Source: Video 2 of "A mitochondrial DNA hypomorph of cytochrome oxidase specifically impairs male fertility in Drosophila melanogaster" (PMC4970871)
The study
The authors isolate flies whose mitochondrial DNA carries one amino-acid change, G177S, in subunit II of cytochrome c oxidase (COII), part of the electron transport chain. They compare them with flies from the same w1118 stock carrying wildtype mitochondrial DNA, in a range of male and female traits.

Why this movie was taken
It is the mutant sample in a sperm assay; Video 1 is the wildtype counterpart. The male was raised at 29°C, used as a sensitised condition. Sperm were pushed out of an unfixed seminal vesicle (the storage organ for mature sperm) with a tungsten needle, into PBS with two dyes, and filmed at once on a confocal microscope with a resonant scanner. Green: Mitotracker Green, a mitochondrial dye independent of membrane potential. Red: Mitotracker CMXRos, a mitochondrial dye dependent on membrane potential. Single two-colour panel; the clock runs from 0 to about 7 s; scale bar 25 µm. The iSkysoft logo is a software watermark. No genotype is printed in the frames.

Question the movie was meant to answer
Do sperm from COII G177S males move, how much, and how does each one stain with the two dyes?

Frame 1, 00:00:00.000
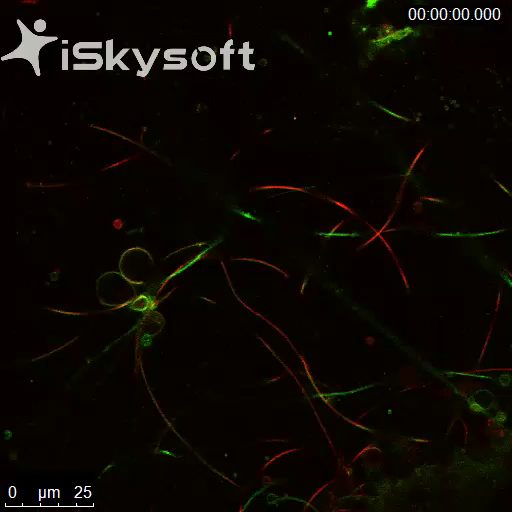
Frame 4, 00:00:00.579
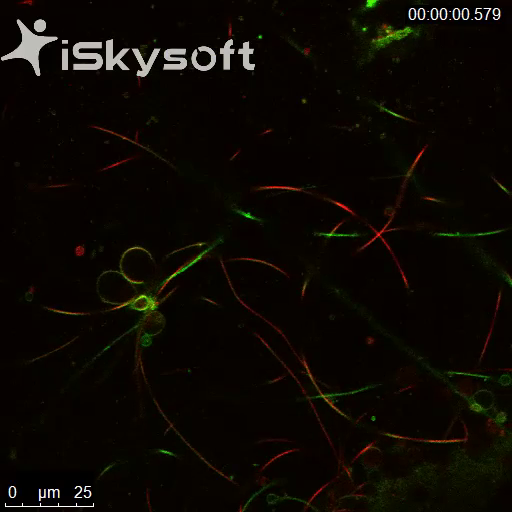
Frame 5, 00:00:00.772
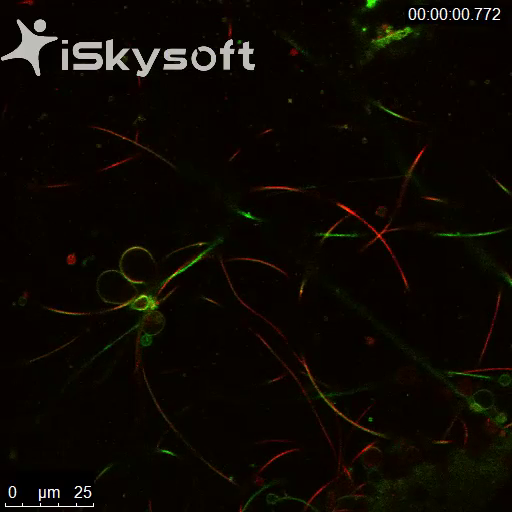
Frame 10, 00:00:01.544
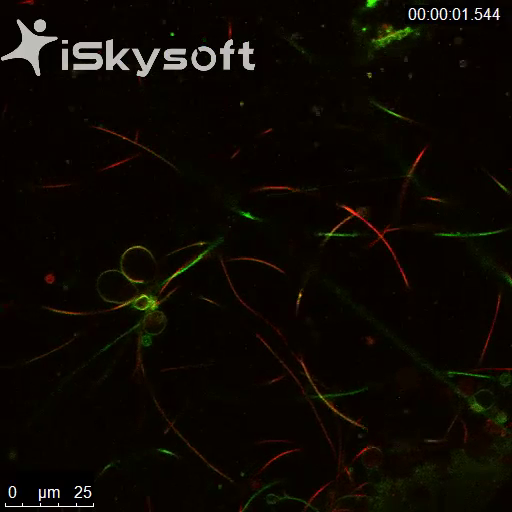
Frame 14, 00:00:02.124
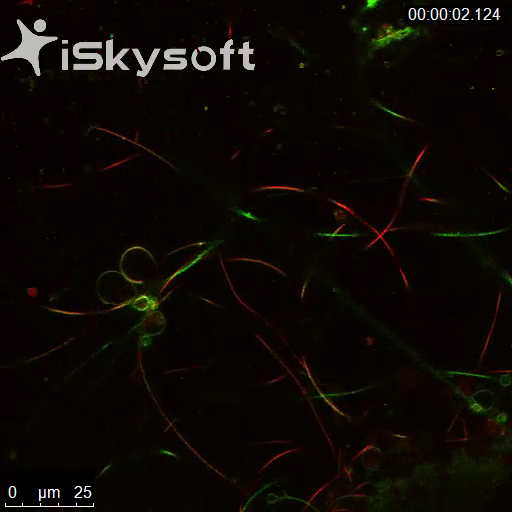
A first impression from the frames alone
A dark section of near-constant length jumps to and fro along one tail: an undersampled travelling bend, or lengthwise sliding of an unevenly stained tail. Seen: an unlit section, mostly about 12-18 µm long, changes place by roughly 8-18 µm between frames. Both its edges move together and the visible parts stay on the same smooth curve (for example 4.06, 4.25 and 4.44 s). Inference: a dynein-driven bend in depth fits well, and the second gap at 1.74 and 4.63 s suits successive bends. The notes did not consider that the tail might slide back and forth along its own track, carrying a poorly stained stretch with it; this would also keep the gap length and the line. Changes in gap length and in the number of gaps argue somewhat against a fixed staining gap. Established: the beat rates reported for these sperm are too fast for 0.19 s frames, so neither direction nor rate can be read. If this is a beat, a mutant sperm can still bend without advancing.

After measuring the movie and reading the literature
A mutant fly sperm tail bends without advancing
One sperm tail from a fly with a mitochondrial mutation stays on a fixed curve while a dark stretch hops along it, most simply because bends moving along the tail lift parts of it out of focus faster than the camera can follow, although depth was not measured.

What is missing comes first: depth was never measured, no inhibitor was used, and the clear case is one tail (1 of 3 tracked in Video 2, 0 of 5 tracks in the two other movies).

A fly sperm tail is far longer than this field, so the movie shows pieces of tails crossing a thin confocal slice. One tail, stained by both dyes, lies on a smooth curve beside the tissue mass. Straightened and plotted against time, its lower 40 µm holds a dark stretch that hops between frames while the curve stays put.

That observation holds. Without the seven duplicate frames, the gap is typically 13 µm long (8.8-19.9), moves about 10 µm per 0.19 s, and its edges move together (r = 0.92, 38 gaps) at every threshold tried. The lit line typically varies by about 0.2 µm. Other structures are steady and the red tail's flicker is uncorrelated, so focus shake is unlikely.

The first reader left two readings open: a bend running along the tail, or the tail sliding with an unstained patch. Rigid sliding fails. With the gap starting at 66-72.5 µm, 5 frames are followed by dark tail and 6 by mostly lit tail; in strictly matched pairs, 6 of 13 disagree strongly. A painted tail cannot do both. Texture tracking was inconclusive, so sliding plus bending remains.

A travelling bend in depth is the best account, about 70%. The pattern has two comparable components (36% and 28%), nearer to a simulated travelling wave than to a standing wave or focus oscillation. But simulated rivals also give high edge correlation, gap centres clump in three places, and phase memory is lost within three samples. A steady rhythm is therefore not shown. Steps average half a cycle, so direction and rate cannot be read. That dynein, not flow, drives it is untested.

Repeats are partial. Wildtype and suppressor tails show some jumps, but drift sideways; the red arch in this movie does the opposite, its gap widening and narrowing (r = -0.84).

The source paper says only that mutant sperm have reduced motility; Figures 7, 8 and 10 and the two vesicle supplements show no beating. Closest is the WDY mutant, whose sperm beat in PBS but do not propel themselves in the tract; held mouse sperm also send depth waves down the tail. What remains is a modest caution from one tail: 'not advancing' at five frames per second need not mean 'not bending'. Fast multifocal imaging with a bleached mark would settle it.

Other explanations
1) Rigid lengthwise sliding of an unevenly stained tail: about 5%. Against: with the gap in nearly the same place, the next tail differs. Of 11 frames with gap start 66-72.5 µm and a measurable continuation, 5 (14, 17, 26, 32, 35) are followed by 89-100% dark tail and 6 (4, 11, 23, 28, 40, 44) by 0-32%. In strictly matched pairs, 6 of 13 disagree over more than half of the next 12 µm; 7 of 13 do not. A rigid pattern should give no strong mismatch. For: the texture test was inconclusive (r 0.13 at zero shift, 0.19 at the gap shift), and gap lengths differ somewhat between the two classes. Sliding combined with bending is open.
2) Standing or two-to-three-state flexing in depth: about 10%. For: clumped centres, short phase memory. Against: two comparable components.
3) Passive flapping in flow: about 10%. Particles drift across the field. Not excluded; needs a dynein- or ATP-blocked control.
4) Stage or focus vibration: about 2%. Against: other structures steady, flicker uncorrelated, component ratio unlike the simulation.
5) Overlapping tails or a neighbour pushing: about 3%. Line scanning may distort gap length but the zone is mostly horizontal, so it should not make the jumps (inference).

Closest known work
Nearest: PMC10786823 (opened by passages). WDY mutant fly sperm beat in PBS but do not propel themselves in the ejaculatory duct or female tract; beats appear as a travelling wave in a kymograph and were counted only where the tail stayed in focus; fastest seminal-vesicle tails 12.3 Hz control, 6.0 Hz mutant. Same: vesicle sperm in PBS, travelling beat, beating without progress. Differs: gene, brightfield at 60 fps. Left as new: only that one G177S tail appears to do likewise, seen as a hopping confocal gap.
PMC3098850 (opened by passages): beat frequency of wild-type and amo fly sperm at 50 frames/s; no depth component in the passages read.
PMC6023239 (opened by passages): mouse flagella carry z-plane waves down the tail, also when tethered and not progressing; other species, direct 3D measurement.
PMC6737910 (not opened, abstract only): multifocal fluorescence of beating flagella, a method that could settle this.

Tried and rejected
Staining texture as a mark for sliding: zero-shift agreement (r 0.60-0.65) came from static crossing tails and vanished when masked; a synthetic slide was poorly recovered, so no conclusion; an earlier version crashed. Edge co-movement as proof of travel: dropped, simulations of rivals also give it. Steady rhythm: dropped, phase memory lost by three samples. Red arch as a second example: dropped, edges oppose (r -0.84), although two of its neighbouring points alternate (r -0.96). Whole-field vibration rejected. Frequency and direction unreadable. Wildtype-versus-mutant comparison not made: one field each, hand-picked tracks. Spectral peaks of the two components, 2.10 Hz (p 0.016) and 2.59 Hz (p 0.0015), lie near the sampling limit and do not agree exactly.

